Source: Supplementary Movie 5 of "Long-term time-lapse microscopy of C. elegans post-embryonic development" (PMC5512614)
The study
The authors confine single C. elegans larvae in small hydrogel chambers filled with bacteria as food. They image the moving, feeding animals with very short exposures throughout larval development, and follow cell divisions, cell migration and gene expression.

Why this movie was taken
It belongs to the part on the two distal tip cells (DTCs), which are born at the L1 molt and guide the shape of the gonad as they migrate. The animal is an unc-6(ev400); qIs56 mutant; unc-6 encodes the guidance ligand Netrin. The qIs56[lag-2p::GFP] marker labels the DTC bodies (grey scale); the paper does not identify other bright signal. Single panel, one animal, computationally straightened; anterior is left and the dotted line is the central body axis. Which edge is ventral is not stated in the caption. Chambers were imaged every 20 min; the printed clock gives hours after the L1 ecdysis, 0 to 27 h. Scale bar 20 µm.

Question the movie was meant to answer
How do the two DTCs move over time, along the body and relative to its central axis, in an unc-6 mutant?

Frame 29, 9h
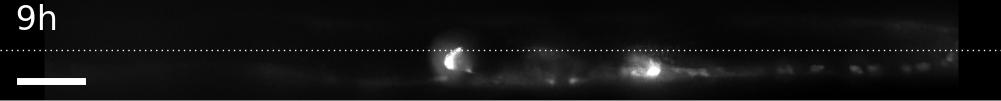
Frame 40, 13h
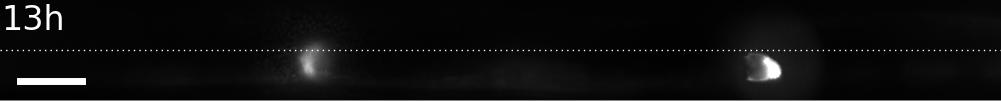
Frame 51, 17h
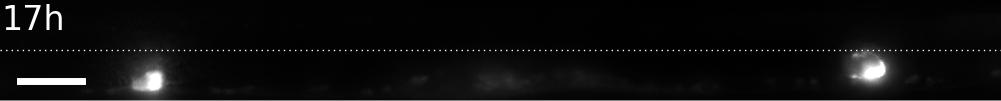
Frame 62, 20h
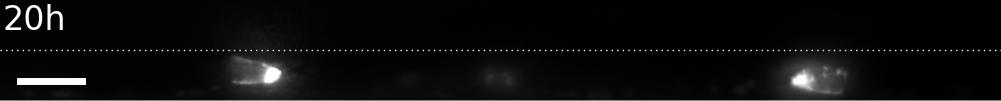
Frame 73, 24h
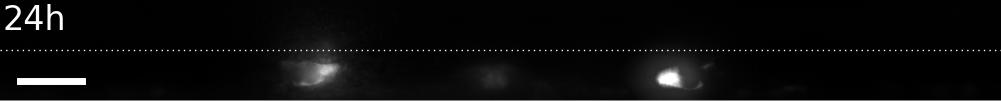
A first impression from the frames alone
Both DTC bodies appear to pivot around the arm tip along its ventral face, in mirror image. Seen: in the anterior cell at 16h, the bright body sits at the outer ventral edge of a nearly complete ring. By 17h it is at the inner ventral edge, and by 18h it leads inward. The posterior body passes from outer ventral (frame 51), to the bottom (frame 52), to the inner side (frame 54). Neither passes over the axis-facing side. Known: wild-type DTCs turn dorsally, and Netrin normally drives that step. Inference: without Netrin the turn may not be a random or simple retrace. The body may be held on or drawn to the ventral side, for example by ventral muscle adhesion or a remaining dorsal repellent, while the longitudinal polarity switch still runs. The notes describe the swing but not that both cells share a ventral side. This is one animal, and the sampled frames are 20 min or more apart.

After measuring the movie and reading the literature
Gonad tip cells reverse directly without Netrin
In one worm lacking the guidance protein Netrin, the two cells leading the gonad arms flipped from facing outward to facing inward within about 20-60 minutes with no dorsal swing seen, unlike a normal worm; only one of the two was caught in mid-flip, slightly toward the belly side.

The decisive tests cannot be run: there is no z information, no imaging faster than 20 min and no second unc-6 animal. The one available test of a ventral offset during the flip itself (frames 50-54) came out against the claim.

In wild-type worms the two distal tip cells lead the gonad arms outward ventrally, cross dorsally and return. This unc-6 (Netrin) mutant omits the crossing. The first reader proposed that, while reversing, both bright cell bodies swing around the arm tip along its ventral face.

The reversal is real. The body caps the outer end of the arm until frame 50 (anterior) or 51 (posterior) and the inner end by 52-53. I measured each body against its own cell outline. Only the posterior cell is caught side-on: frame 52, ventral by 0.12 radius in all 15 measurement settings. The anterior cell is outward at 50 and already inward, level and blurred at 51 (9 of 15 settings ventral). Thus ventral mid-flip passage is sampled in 1 of 2 cells, and a quick or lateral anterior passage is not excluded.

Both bodies do lean ventral around the turn: over frames 46-54, 9/9 and 7/9 frames, mean about 0.1 radius. But this is weak. Frames 50-54 lie inside background; the same anterior cell drifts to -0.42 while not turning, and the wild-type anterior cell to +0.40. The wild-type posterior cell also leans ventral in frames 32-35, then goes dorsal, so leaning does not predict route.

The control works: in wild type 2 of 2 bodies pass dorsally, with four side-on frames each and peaks of -0.54 and -0.64. The mutant shows 0 of 2 such excursions and flips in about 20-60 min. The nerve cord stays at the lower edge by eye; the numerical check failed.

What is seen, then, is a direct reversal on the ventral half of one animal. That it is short because the dorsal leg is missing is inference. Ventral adhesion or another cue is untested. The source paper reports ventral inward migration and plots each cell as a single point, so it does not describe the body's route. The nearest paper I opened, PMC4046927, already shows ventralised arms in unc-6(ev400) and states that phases 1 and 3 keep normal timing. Later work reports talin at the ventral wall and at the inside of the turn. What is left as new is a coarse live view of two cells. Agarwal et al. 2022 was not available and may cover it. Many unc-6 animals in 3D every few minutes would settle the route.

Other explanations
These concern the route around the tip. (1) Lateral passage seen in projection: about 40%. For: offset near zero in anterior 51 and posterior 53. Against: posterior 52 is ventral in 15/15 settings. No z data in the movie, though stacks were acquired. (2) Ventral passage in both, by a bias: about 20%; by chance, different routes in other animals: about 25%. For bias: both cells tilt ventral beforehand. Against: n = 2 in one animal; two random two-way choices agree half the time. (3) Apparent tilt from roll or outline noise: about 15%. For: background excursions to -0.42 and +0.40. Against: cord stays at lower edge by eye; measure is relative to the cell's own outline. Active ventral attraction or a residual dorsal repellent is a sub-case of (2); nothing here tests it.

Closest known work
Nearest opened: PMC4046927. unc-5, unc-6 and unc-40 mutants execute phases 1 and 3 with normal timing but often fail phase 2, giving ventralised arms; unc-6(ev400) shown. Same outcome and allele; differs in being endpoint images. Left as new: only the 20-min live view of cell-body orientation through the reversal, in 2 cells.
PMC12445740 (opened): unc-5 loss sends the DTC out and back along the ventral body; cites integrin/talin at the inside of a single U-turn.
PMC12265568 (opened): talin polarity before, during and after turns, and torque model citing Agarwal et al. 2022; not unc-6 in passages read.
PMC4546399 (opened): ventralised arms in unc-5 and mig-2, endpoint. PMC4072510 (opened): timing of the dorsal turn.
Agarwal et al. 2022 (Dev Cell): not found in searches, not opened; it may already contain a netrin-pathway turning case.

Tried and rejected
Bounding-box offsets (+0.29/+0.35 for frames 46-50) were rejected because the outline spanned the whole row in several turn frames; filled outlines shrank the effect, and 15 settings shrank it again. Automatic nerve-cord check failed. Rejected: 'both bodies pass over the ventral face' (only 1 of 2 sampled) and 'ventral tilt marks ventral passage' (wild-type posterior cell contradicts it). Other movies carry no DTC marker and were not opened.

